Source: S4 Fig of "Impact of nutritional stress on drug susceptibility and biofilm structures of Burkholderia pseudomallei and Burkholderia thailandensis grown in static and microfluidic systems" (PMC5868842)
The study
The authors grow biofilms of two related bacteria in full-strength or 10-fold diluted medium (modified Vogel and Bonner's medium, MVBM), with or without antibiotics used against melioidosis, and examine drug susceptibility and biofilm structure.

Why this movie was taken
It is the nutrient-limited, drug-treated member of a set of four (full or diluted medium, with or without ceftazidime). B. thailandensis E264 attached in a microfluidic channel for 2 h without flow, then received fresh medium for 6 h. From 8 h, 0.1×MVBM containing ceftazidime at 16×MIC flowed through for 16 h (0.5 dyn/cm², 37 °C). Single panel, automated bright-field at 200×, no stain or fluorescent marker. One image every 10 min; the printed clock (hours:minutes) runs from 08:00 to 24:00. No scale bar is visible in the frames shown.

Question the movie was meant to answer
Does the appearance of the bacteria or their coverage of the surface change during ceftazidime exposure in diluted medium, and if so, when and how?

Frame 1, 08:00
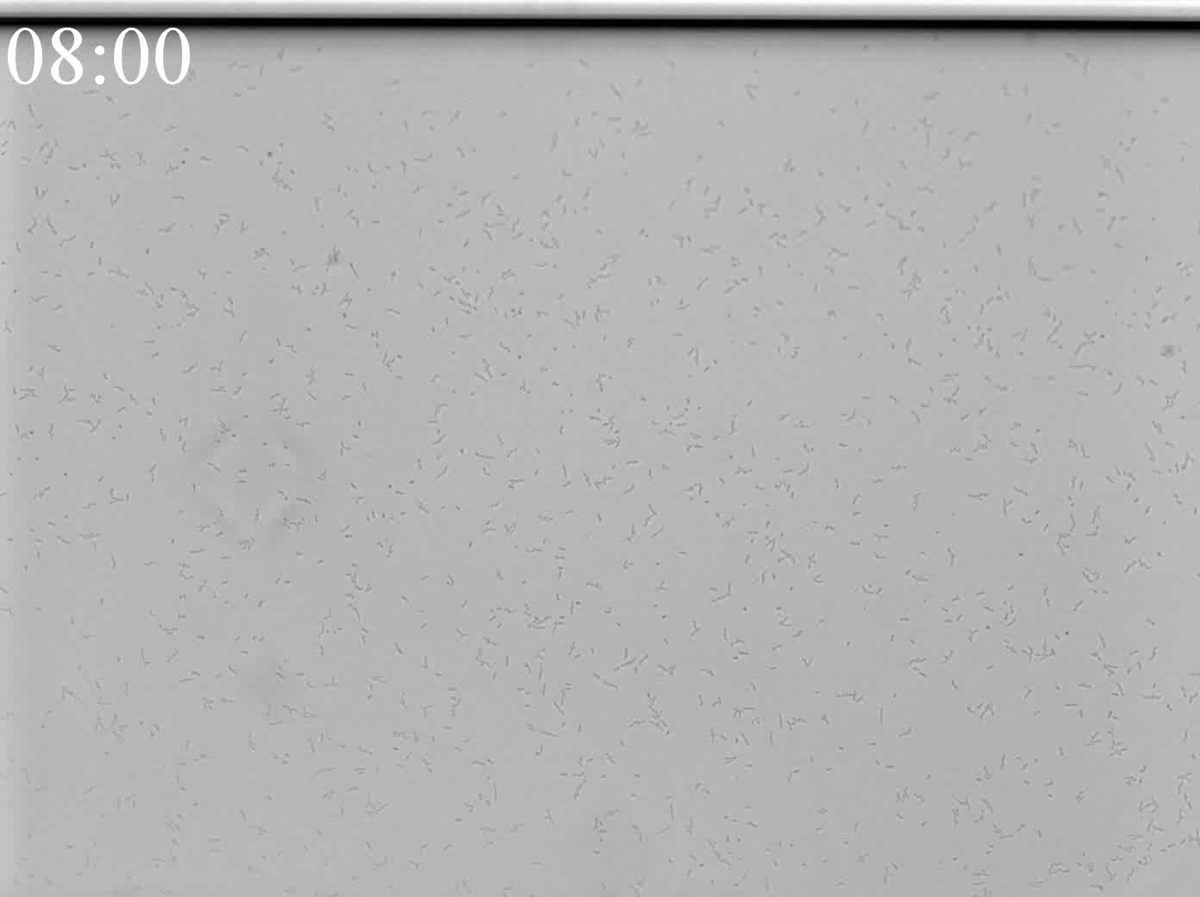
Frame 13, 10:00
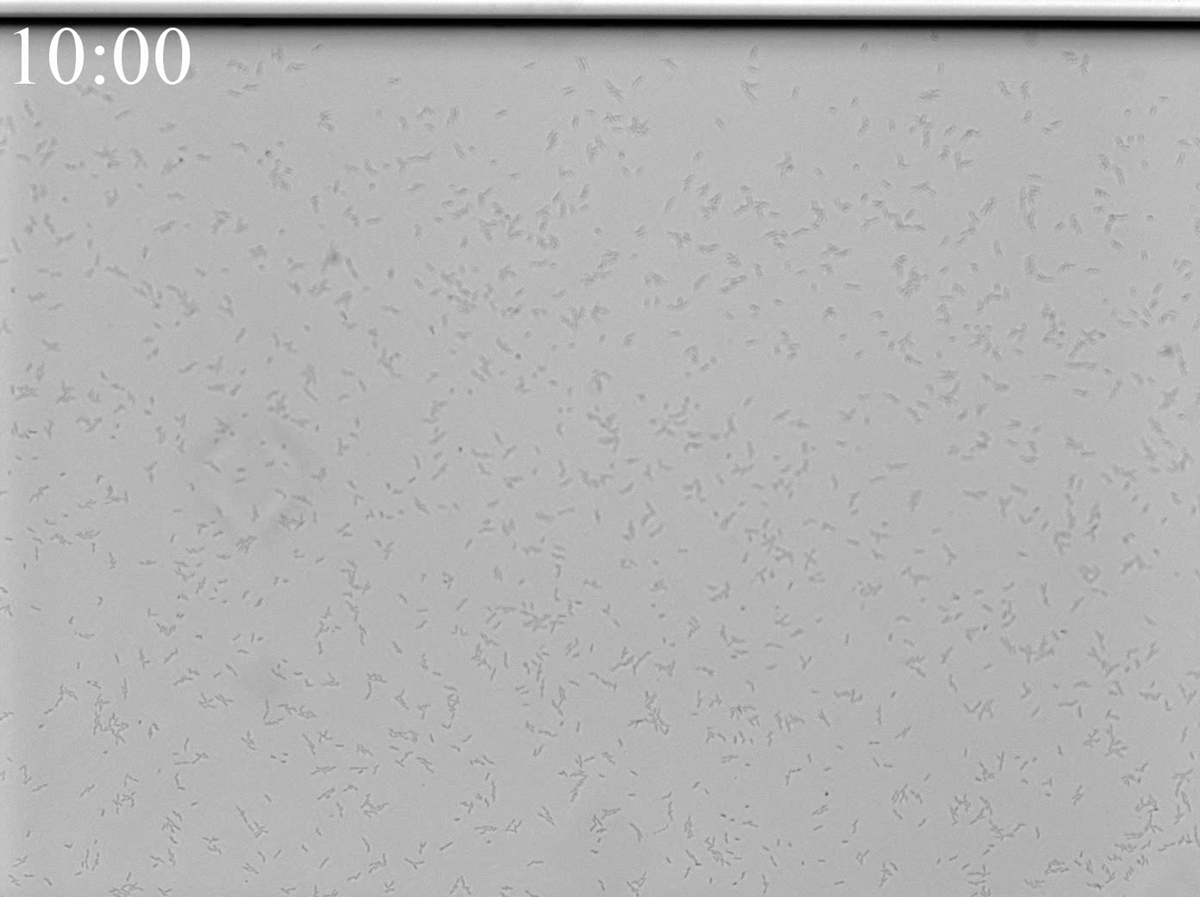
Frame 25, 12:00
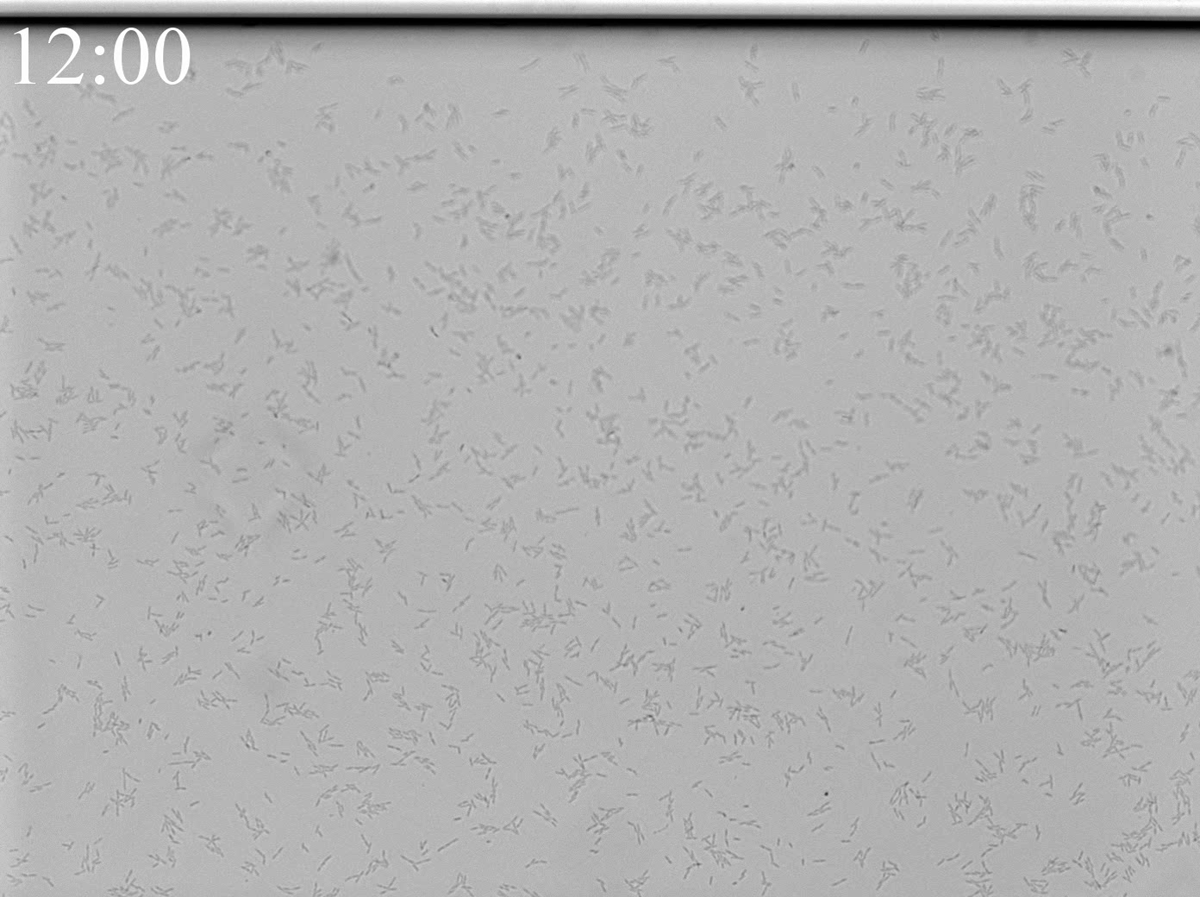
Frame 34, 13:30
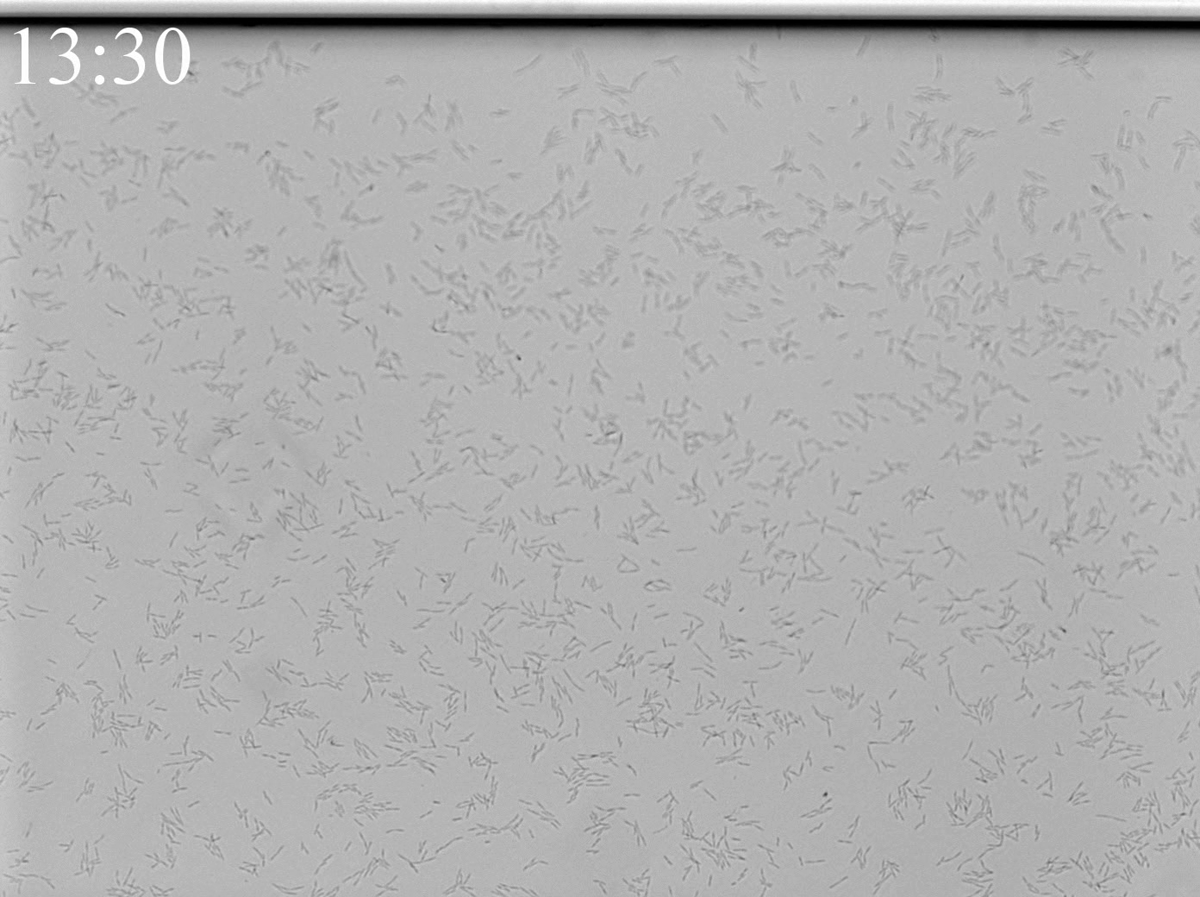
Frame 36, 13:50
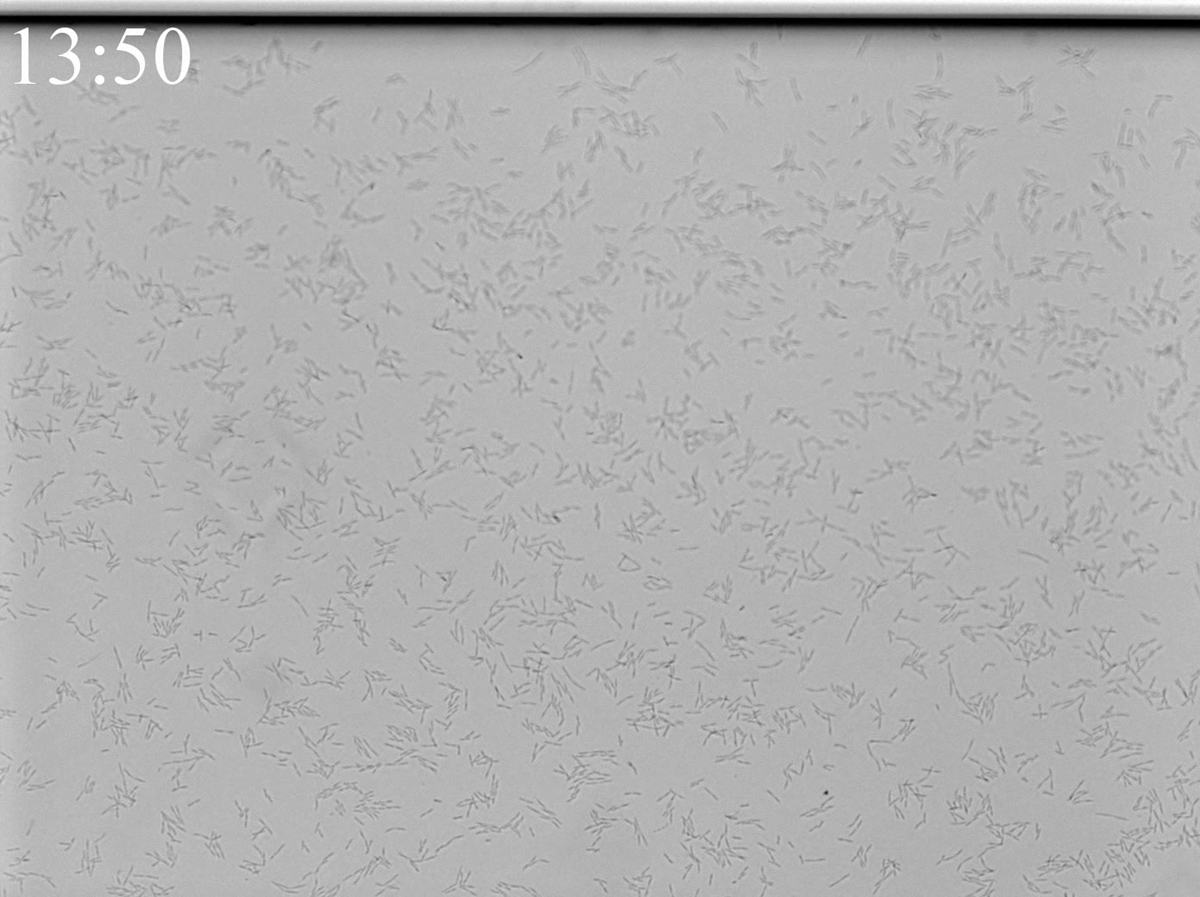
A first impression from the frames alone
The attached population makes roughly one more round of division under drug, then stops separating. The stepwise gains in distinguishable rods in the notes (about a tenth, over a fifth, over a quarter, then about a fifth) multiply to roughly a doubling between 08:00 and 15:50. Number then barely changes while length keeps rising. That is close to one extra division per starting cell. The block may therefore be counted in cell cycles and not in hours: cells already committed to a septum finish it, and the next septum fails. This would also explain why filaments appear sooner in full-strength medium, where a cycle is shorter. Landing rods, losses and splaying sisters all affect the count, so 'one division' is a hypothesis. Slow drug arrival or gradual acylation of PBP3 could give a similar lag.

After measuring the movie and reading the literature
Rod length early in drug predicts splitting
In one movie of attached bacteria given ceftazidime in diluted medium, 35 of 63 followed rods later came apart into two or more pieces and 28 did not, and the ones that did not were nearly always the shortest at the start (0 of 22 rods under 7.5 pixels split, against 26 of 27 of 9 pixels or more).

The first reader inferred that attached B. thailandensis makes about one more division under ceftazidime in diluted medium, then stops separating. The average is close to right; one division per cell is not. The mechanism cannot be tested here: no septal marker, no drug front, and no second growth rate with readable lineages.

A whole-field object count stays near 1,060-1,090 until 11:30, climbs to about 1,900 by 15:30, then levels off or falls while covered area rises. The early stepwise gains are not seen. The curve counts divisions poorly: sisters touch, early frames are soft, and pieces become countable as filaments splay and focus sharpens. Landing is about 4% before noon but up to 35% of the later rise.

I therefore followed isolated founders in the drift-corrected movie. Of 63 with a clear outcome, 28 never split, 23 became two pieces and 12 became three or more, a mean of 1.75-1.94. Widely varying numbers were the reader's own ground for refutation.

The spread is orderly. Of rods under 7.5 px at 08:30-08:50, 0 of 22 split; of rods of 9 px or more, 26 of 27 did; between, 9 of 14, so the threshold is not sharp. Of 22 tracked unsplit rods, 19 at least doubled in length unbroken; three stayed small. In the untreated diluted-medium movie, 9 of 11 short founders with a clear outcome had split by the same frame, although landing there is heavy and my scoring more lenient.

The reading I favour is that position in the cell cycle when the drug acts sets fate: short, young rods fail their next septum, while long rods release septa present or well advanced. This keeps the reader's idea that committed septa finish and rejects a quota of one cycle. It is inference. Some long 'rods' were probably already joined sisters, so length may partly count cells already there. A block that takes one to two hours would give the same pattern.

Scaling of the lag with generation time is untested. Planktonic doublings differ 1.25-fold but reported onsets fourfold. Attached rods here doubled in about 3.7 h, and slow growth alone delays visible lengthening. The full-medium drug movie is too dense for lineages.

The paper reports filament onset and PBP3 as the probable target, with no counts or lineages in what I read. The nearest opened study follows single E. coli lengths but assumes division stops. What is left is a modest new case, from 63 hand-scored founders in one movie.

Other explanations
1. One extra division per founder (first reader). For: mean 1.75-1.94. Against: 28/63 never split and 12/63 gave 3+, meeting its own refutation test. About 5% as a literal quota.
2. Delayed block (slow drug arrival or gradual PBP3 acylation), with normal division for about 1-2 h after 08:30. For: predicts the same length threshold (8 px threshold, assumed 10-12 px division length, 3.7 h doubling). Against: nothing measured here. About 40%; it overlaps with the preferred reading, since phase still sets outcome.
3. Landing cells. For: up to 35% of the rise after 12:00. Against: about 4% before 12:00, and 35/63 isolated lineages split. A contributor.
4. Focus and splaying. For: count flat until 11:30, then jumps as contrast sharpens. A strong contributor to timing; does not explain why 0/22 short rods split.
5. Short objects are upright, dying or very slow cells. For: 3/22 tracked unsplit rods grew slowly (5.7-7.8 h). Against: 19/22 doubled every 2.3-4.6 h.
6. Lag scales with generation time. Untested. Planktonic doublings (75 v 94 min, 1.25x) cannot give the paper's 0.5 v 2 h onsets (4x); attached rods here doubled in about 3.7 h, so slow channel growth might, but S2 growth was not measured. Slow growth also delays visible lengthening without any counting.

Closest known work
Nearest opened: PMC10333910 (passages opened), single E. coli in carbenicillin with initial and final lengths tracked; its model assumes division stops under drug and links length to lysis, not to residual division.
PMC5868842 (opened): source; filament onset only.
PMC7364477 (passages opened): B. pseudomallei in beta-lactams including ceftazidime; filamentation and lengths at 4 h; no divisions per founder in passages read.
PMC7082316 (passages opened): E. coli in cephalexin or ceftazidime; filamentation then lysis, some mutants lysing at the first division round.
PMC5016829 (passages opened): with cephalexin, FtsZ sites show no invagination (n=27), consistent with new constrictions failing.
Left as new: the per-founder tally and its dependence on early length in B. thailandensis. Filamentation under PBP3 inhibitors is textbook. All 10 searches covered titles and abstracts only, and no full paper on residual division was located, so absence is weakly tested.

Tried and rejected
Whole-field object and ridge counts as a division count: confounded by touching sisters, focus and crossings; the same ridge measure swings with focus in S1 and S2. Drift of 1-4 px was corrected before tracking. S2 lineages, even in its sparsest patch: unresolvable. S2 growth rate: not measured, since area cover is affected by overlap and focus. 31 of 94 candidates in the main movie were left out (branched, clustered or ambiguous), and 11 of 40 in S3 (6 ambiguous, 5 blank windows).

